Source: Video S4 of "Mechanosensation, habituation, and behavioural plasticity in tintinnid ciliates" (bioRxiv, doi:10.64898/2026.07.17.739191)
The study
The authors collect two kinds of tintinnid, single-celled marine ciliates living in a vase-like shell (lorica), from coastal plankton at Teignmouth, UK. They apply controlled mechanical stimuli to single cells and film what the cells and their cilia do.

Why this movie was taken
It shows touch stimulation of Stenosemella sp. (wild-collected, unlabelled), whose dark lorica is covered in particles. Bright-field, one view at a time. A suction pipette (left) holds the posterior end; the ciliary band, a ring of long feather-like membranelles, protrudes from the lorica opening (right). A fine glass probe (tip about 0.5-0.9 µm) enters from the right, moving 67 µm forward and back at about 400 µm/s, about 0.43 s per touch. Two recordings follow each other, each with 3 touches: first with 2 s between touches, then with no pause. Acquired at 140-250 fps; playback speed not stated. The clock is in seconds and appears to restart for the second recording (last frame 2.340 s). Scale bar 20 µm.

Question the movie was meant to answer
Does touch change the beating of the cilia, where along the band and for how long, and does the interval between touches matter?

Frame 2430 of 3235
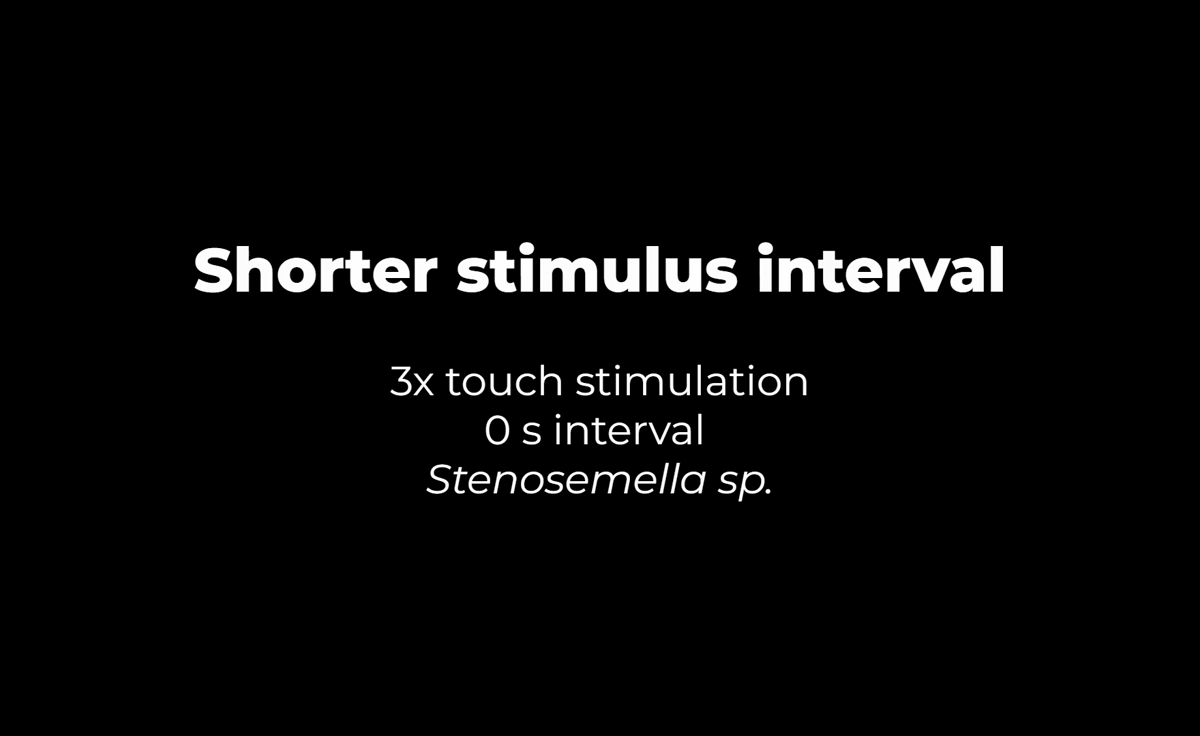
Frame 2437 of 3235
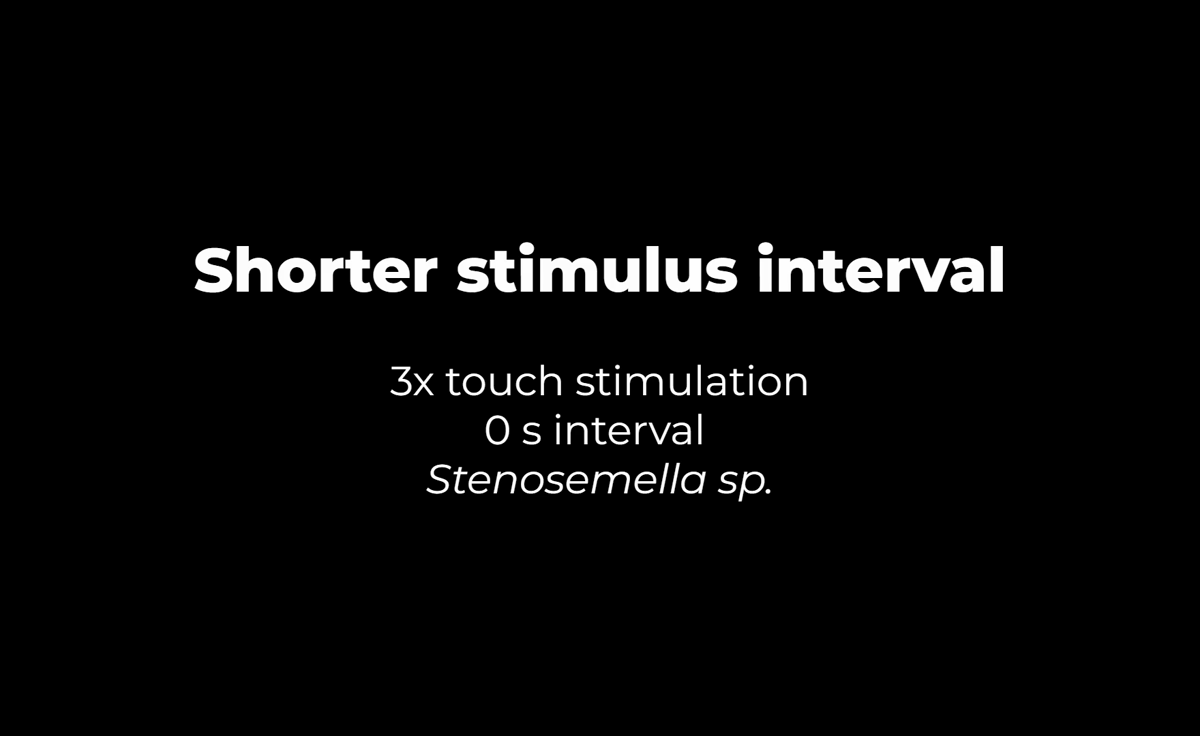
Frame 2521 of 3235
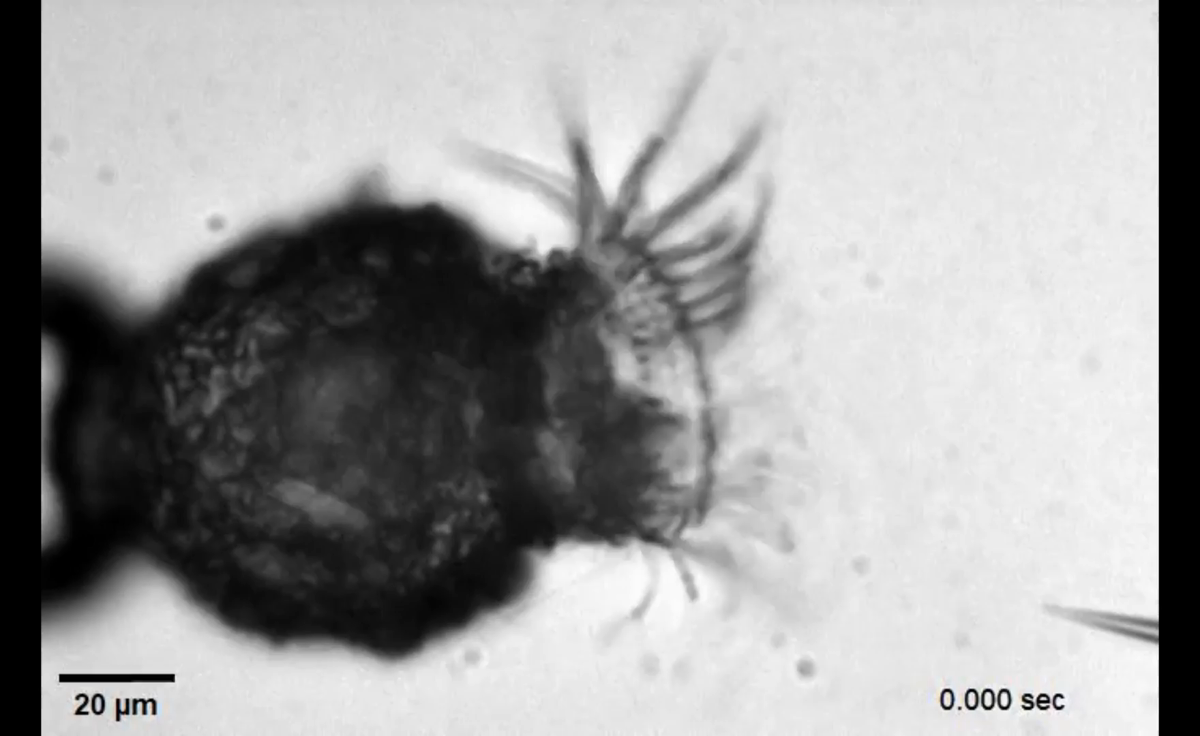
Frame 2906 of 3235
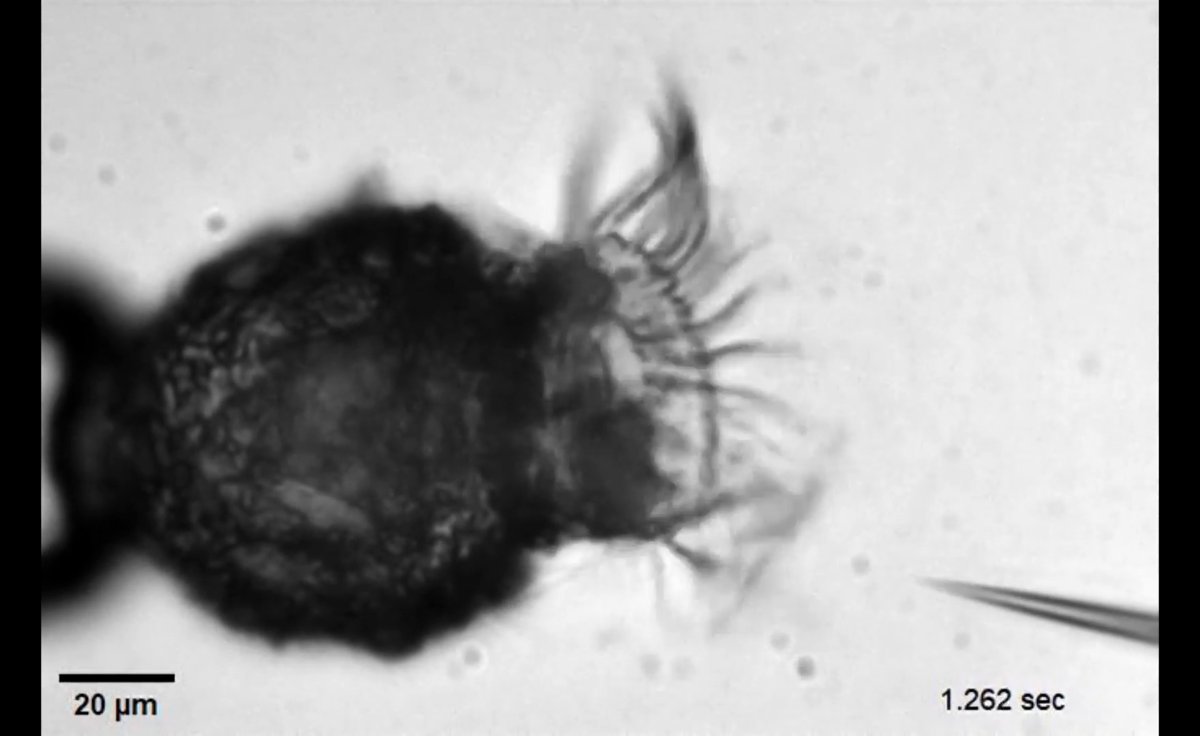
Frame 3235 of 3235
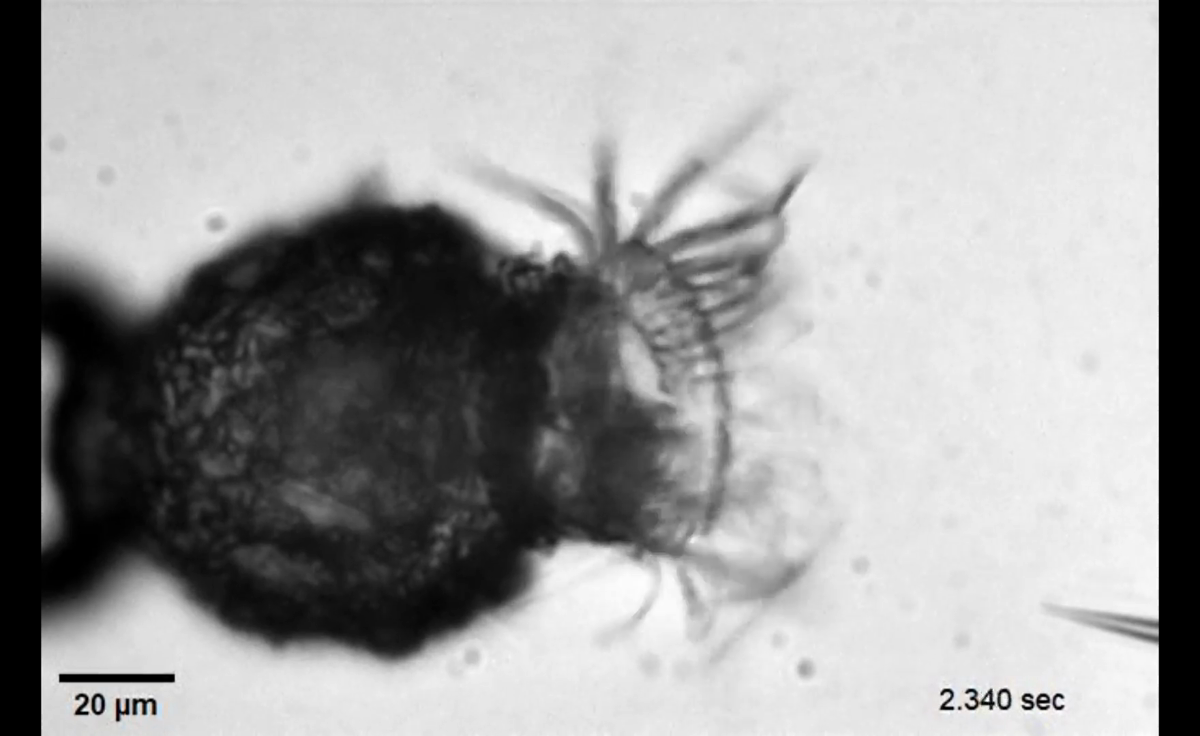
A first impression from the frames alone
The second reversal ends while the probe is still at the band, and reversals shorten when touches follow at once. Frames: hooked, looped blades last about 0.25 s at the first touch (from 0.610 s) but only about 0.1-0.15 s at the second and third (from 1.065 and 1.459 s). At 1.201 s the probe tip is still at the outer blades, yet the far flank is already fanning. Reversal is therefore not simply maintained by contact. With 2 s rests the first recording shows about 0.3 s each time. Established: ciliate calcium channels can inactivate with calcium, and action potentials have refractory periods. Inference: the trigger resets quickly enough to fire again within about 0.4 s, but what sets reversal duration recovers more slowly.

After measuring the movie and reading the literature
Rapid repeat touches: shorter second reversal, already plotted
In one recording of one shelled ciliate touched three times without pause, the cilia reversed all three times and on the far side the second reversal was shortened and began to relax while the probe was withdrawing, but the authors already plot reduced repeat responses, and recovery during held contact, over many recordings.

What is missing comes first: this is one recording with three touches. It has no held probe, no graded intervals and no calcium or voltage signal, so it cannot show why reversals end or what recovers slowly.

Stenosemella is a small marine ciliate with a ring of feather-like ciliary blades. A touch makes the ring briefly beat the other way. The first reader proposed that in rapid succession later reversals shorten, and that the second ends before the probe leaves.

All three touches reversed the far flank. There, the second reversal was shorter than the first by every measure: 0.24-0.30 against 0.37 s for departure from normal beating, 0.12-0.20 against 0.18-0.33 s for the hooked pose. The third was shorter by some measures and longer by others. In the middle of the band the second was not shortened (0.36 against 0.37 s). Frames 19.7 ms apart strobe a 31-45 Hz beat, so a few hundredths of a second are uncertain. Probe depth was equal at three of three touches, so weaker contact along the probe axis is excluded.

At 1.20 s the far flank is opening with the tip among the outer blades, and something similar occurs at the third touch. In both the probe was already withdrawing. At the second, normal poses returned at about 1.28-1.32 s, with the tip outside. The movie shows relaxation beginning, not finishing, near contact. The 2 s recording gave disturbances of about 0.7-1.0 s, not 0.3 s, and is a weak control.

The paper has the result with better data: reduced responses to successive touches over 20 recordings from 6 cells, and partial recovery after about 0.5 s of held contact over 9 recordings from 6 cells. The held-contact trial is the test the first reader asked for. Figure S2 shows reversal width varying between touches even at 2 s intervals, so small differences in one trial mean little. In Schmidingerella the three rapid touches merge into one reversal of about 1.5 s, so nothing here extends beyond Stenosemella.

The mechanism is inference. In Paramecium, touch currents are transient and ciliary calcium channels inactivate within milliseconds, which makes a self-ending response ordinary. The same literature reports no refractoriness to touch, which speaks against a simple refractory account. What remains unpublished, as far as I read, is a duration count at zero interval, and this recording does not supply it. Verdict: real in outline, half-right in numbers, already in the source paper, low interest.

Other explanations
1. Trial variation plus strobed sampling: differences of 0.04-0.13 s are 2-7 samples, and the order of touches changes with region and threshold. About 50% as a sufficient account of the duration differences in this one recording. Against: the paper's mean trend.
2. Shallower contact later: rejected for axial depth (0-1 px at 3 of 3 touches), under 5%. Sideways or focus shift was not measured.
3. Reversal ends because the probe leaves: fits this movie in part, since full recovery at touch 2 comes with the tip clear and touch 1 opens with the tip just outside. Against it as the only rule: held-contact trials in the paper recover partly at about 0.5 s. About 20%.
4. Overlap of responses: between touches 1 and 2 only two frames (0.98 and 1.00 s) fall back inside the normal range. This is part of the best explanation, not a separate one.

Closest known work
Source preprint (opened): same species, same protocol, the same trend over 20 recordings, plus the held-probe test. Left over: only a per-touch duration at 0 s interval, which this movie does not settle.
PMC8208649 (opened, passages): Paramecium touch currents are transient, deflection duration has no effect, adaptation is a possible cause; stimuli sum 'with no sign of refractoriness'. Same: the response is not held by contact. Differs: species, electrical read-out, and it speaks against a refractory account.
PMC9946239 (opened, passages): Paramecium ciliary calcium channels inactivate within ms through calcium; calcium is then expelled. Makes the mechanism plausible; not tested here.
PMC10206458 (not opened, search listing only): Paramecium contact-triggered avoiding reactions.

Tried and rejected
Probe trackers in checks failed (wrong axis, an error, saturated search) and were dropped; the corrected one has spurious points near x 644 (frames 2881, 2893), read by eye instead. A discriminant trained on touch 1 hooks disagreed with one trained on touch 3, showing dependence on beat phase; replaced by a cross-touch hook library. Region test: far-flank result holds in 3 boxes, mid-band does not show it; the mid-band departure measure barely detected reversal at all, so that region is a weaker read-out. Beat frequency not measurable at 19.7 ms. My earlier statement that touch 2 is shortest on every measure is withdrawn: the filtered departure measure makes touches 2 and 3 equal, and mid-band makes touch 3 shortest. First recording durations change with filtering (touch 1 0.7 or 0.97 s), so it is not a reliable control.

